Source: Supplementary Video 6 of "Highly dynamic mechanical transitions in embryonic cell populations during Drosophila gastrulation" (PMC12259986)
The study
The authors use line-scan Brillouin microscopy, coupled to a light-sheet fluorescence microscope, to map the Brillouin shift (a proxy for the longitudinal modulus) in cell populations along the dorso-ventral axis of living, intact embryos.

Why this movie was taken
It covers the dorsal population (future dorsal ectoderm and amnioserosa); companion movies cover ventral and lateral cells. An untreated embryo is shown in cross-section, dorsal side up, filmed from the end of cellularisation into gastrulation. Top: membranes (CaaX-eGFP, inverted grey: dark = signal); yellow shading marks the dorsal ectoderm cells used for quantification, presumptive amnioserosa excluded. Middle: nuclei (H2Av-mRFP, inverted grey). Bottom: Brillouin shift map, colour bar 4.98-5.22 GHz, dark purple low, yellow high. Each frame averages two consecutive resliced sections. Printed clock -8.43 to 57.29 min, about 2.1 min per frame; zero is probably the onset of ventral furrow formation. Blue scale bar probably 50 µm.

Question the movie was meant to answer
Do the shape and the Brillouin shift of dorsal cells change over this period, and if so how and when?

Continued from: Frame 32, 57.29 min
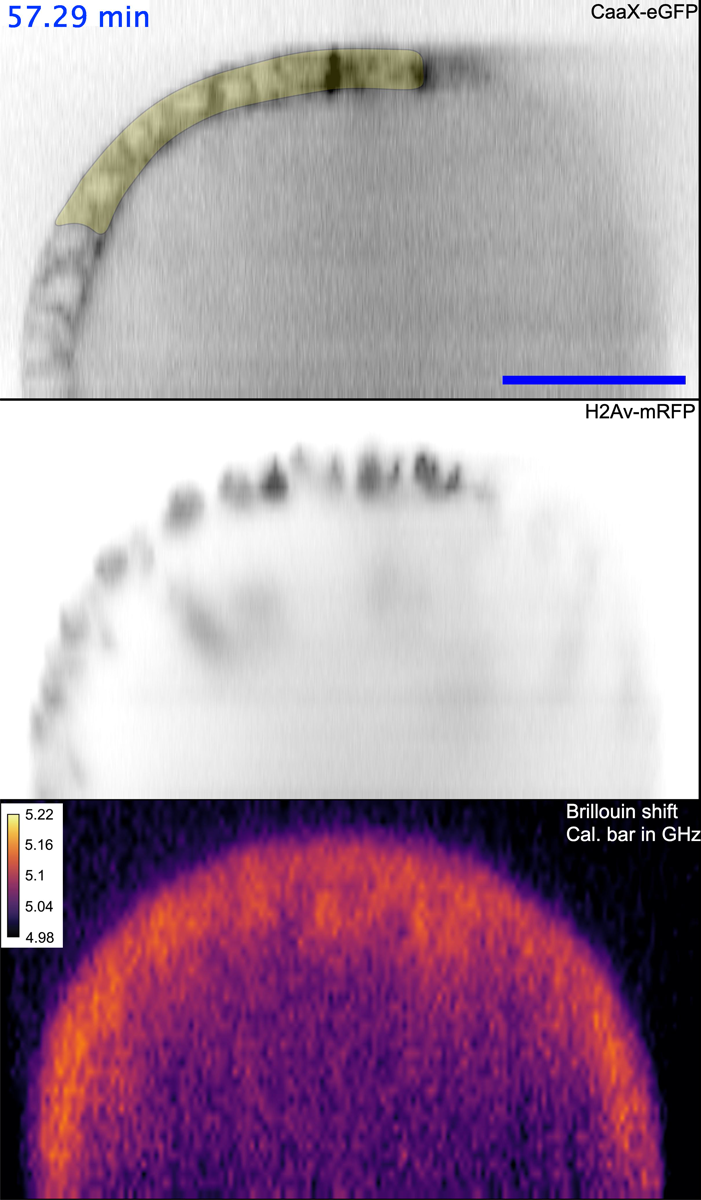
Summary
The dorsal blastoderm first lengthens its columnar cells and then spreads into a thin epithelium while tissue elsewhere probably moves ventrally and inward. From -8.43 to about 17 min, CaaX membranes extend basally and shaded cells grow from roughly 33 to 45 µm tall. The whole sheet slides about 23 µm over the crest until about 9 min, best explained by rolling of the embryo, and crowded H2Av nuclei become staggered from about 10 min.

Stretching starts at the side: dorsolateral neighbours begin moving ventrally by about 13 min, and the shaded patch widens from about 19-21 min. Thinning is fastest from about 25 to 34 min, strongest beside the presumptive amnioserosa, and reaches the flank later. By 57.29 min the patch is about 119 µm wide and 9-13 µm tall. Nuclear spacing over the crest rises from about 7-9 µm at 25 min to 15-20 µm by 50 min, so cells really widen, but outline width overstates this because the outline does not always follow the same cells. Ventral pull probably contributes, but its source is out of view.

The Brillouin layering keeps its form until about 25 min while its high-shift zone slowly dims. That zone then thins and fades over the crest, persisting longest on the taller flank.

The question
The movie answers the shape part clearly and the Brillouin part mostly as to direction and timing. Dorsal cells lengthen (-8.43 to 17.01 min), begin widening by 25.49 min and are strongly flattened at 42.45 and 57.29 min. The exact onset of shortening is uncertain because the basal boundary is ambiguous near 25 min.

Mean shift inside the shaded outline, read from the colour scale, falls from about 5.14 GHz at the start to 5.128 at 25.49 min, 5.112 at 42.45 min and 5.106 at 50.93-57.29 min, so decline is slow during lengthening and steepest during flattening. Most of it comes from fading and loss of the basal high-shift zone. The crest layer 5-10 µm deep falls less, from about 5.114 to 5.106 GHz between 25 and 42 min, while the same layer on the flank barely changes, arguing against instrument drift. This fits a lower longitudinal modulus in flattening cells, but yolk mixing matters once cells are about 10 µm thick, and cause cannot be inferred.

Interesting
First, nuclei stagger as growth ends, then re-space as the sheet spreads. Crowding may make cells share width by placing nuclei at different depths. Confidence is moderate, since cells cross the plane. Three-dimensional nuclear tracking with furrowing blocked (*twist snail* mutants) would show whether spreading relieves it.

Second, the high-shift zone begins around the bases, and growing cells enclose it. A faint H2Av band lies about 10-14 µm deeper than its peak, overlaps its inner side early and has largely faded by 25.49 min. Lipid droplets carry H2Av through Jabba (PMC6089599), and in a companion ventral-side recording the droplet marker Lsd2 likewise peaks about 8-12 µm deeper than the early shift maximum. Droplets are thus a good candidate for the H2Av band but could explain only the inner part of the high-shift zone. Droplet dyes and *Jabba* mutants could test the H2Av link; displacing droplets would test the Brillouin link.

Third, the outlined cross-sectional area rises around 34 min, falls by 42 min and rises again late, largely because outline boundaries jump by 10-20 µm while the nuclei beside them barely move. It is therefore weak evidence for head-tail deformation. A companion surface view does show dorsal nuclei elongated along the dorso-ventral axis, so some head-tail narrowing remains plausible; whole-volume cell tracking would settle it.

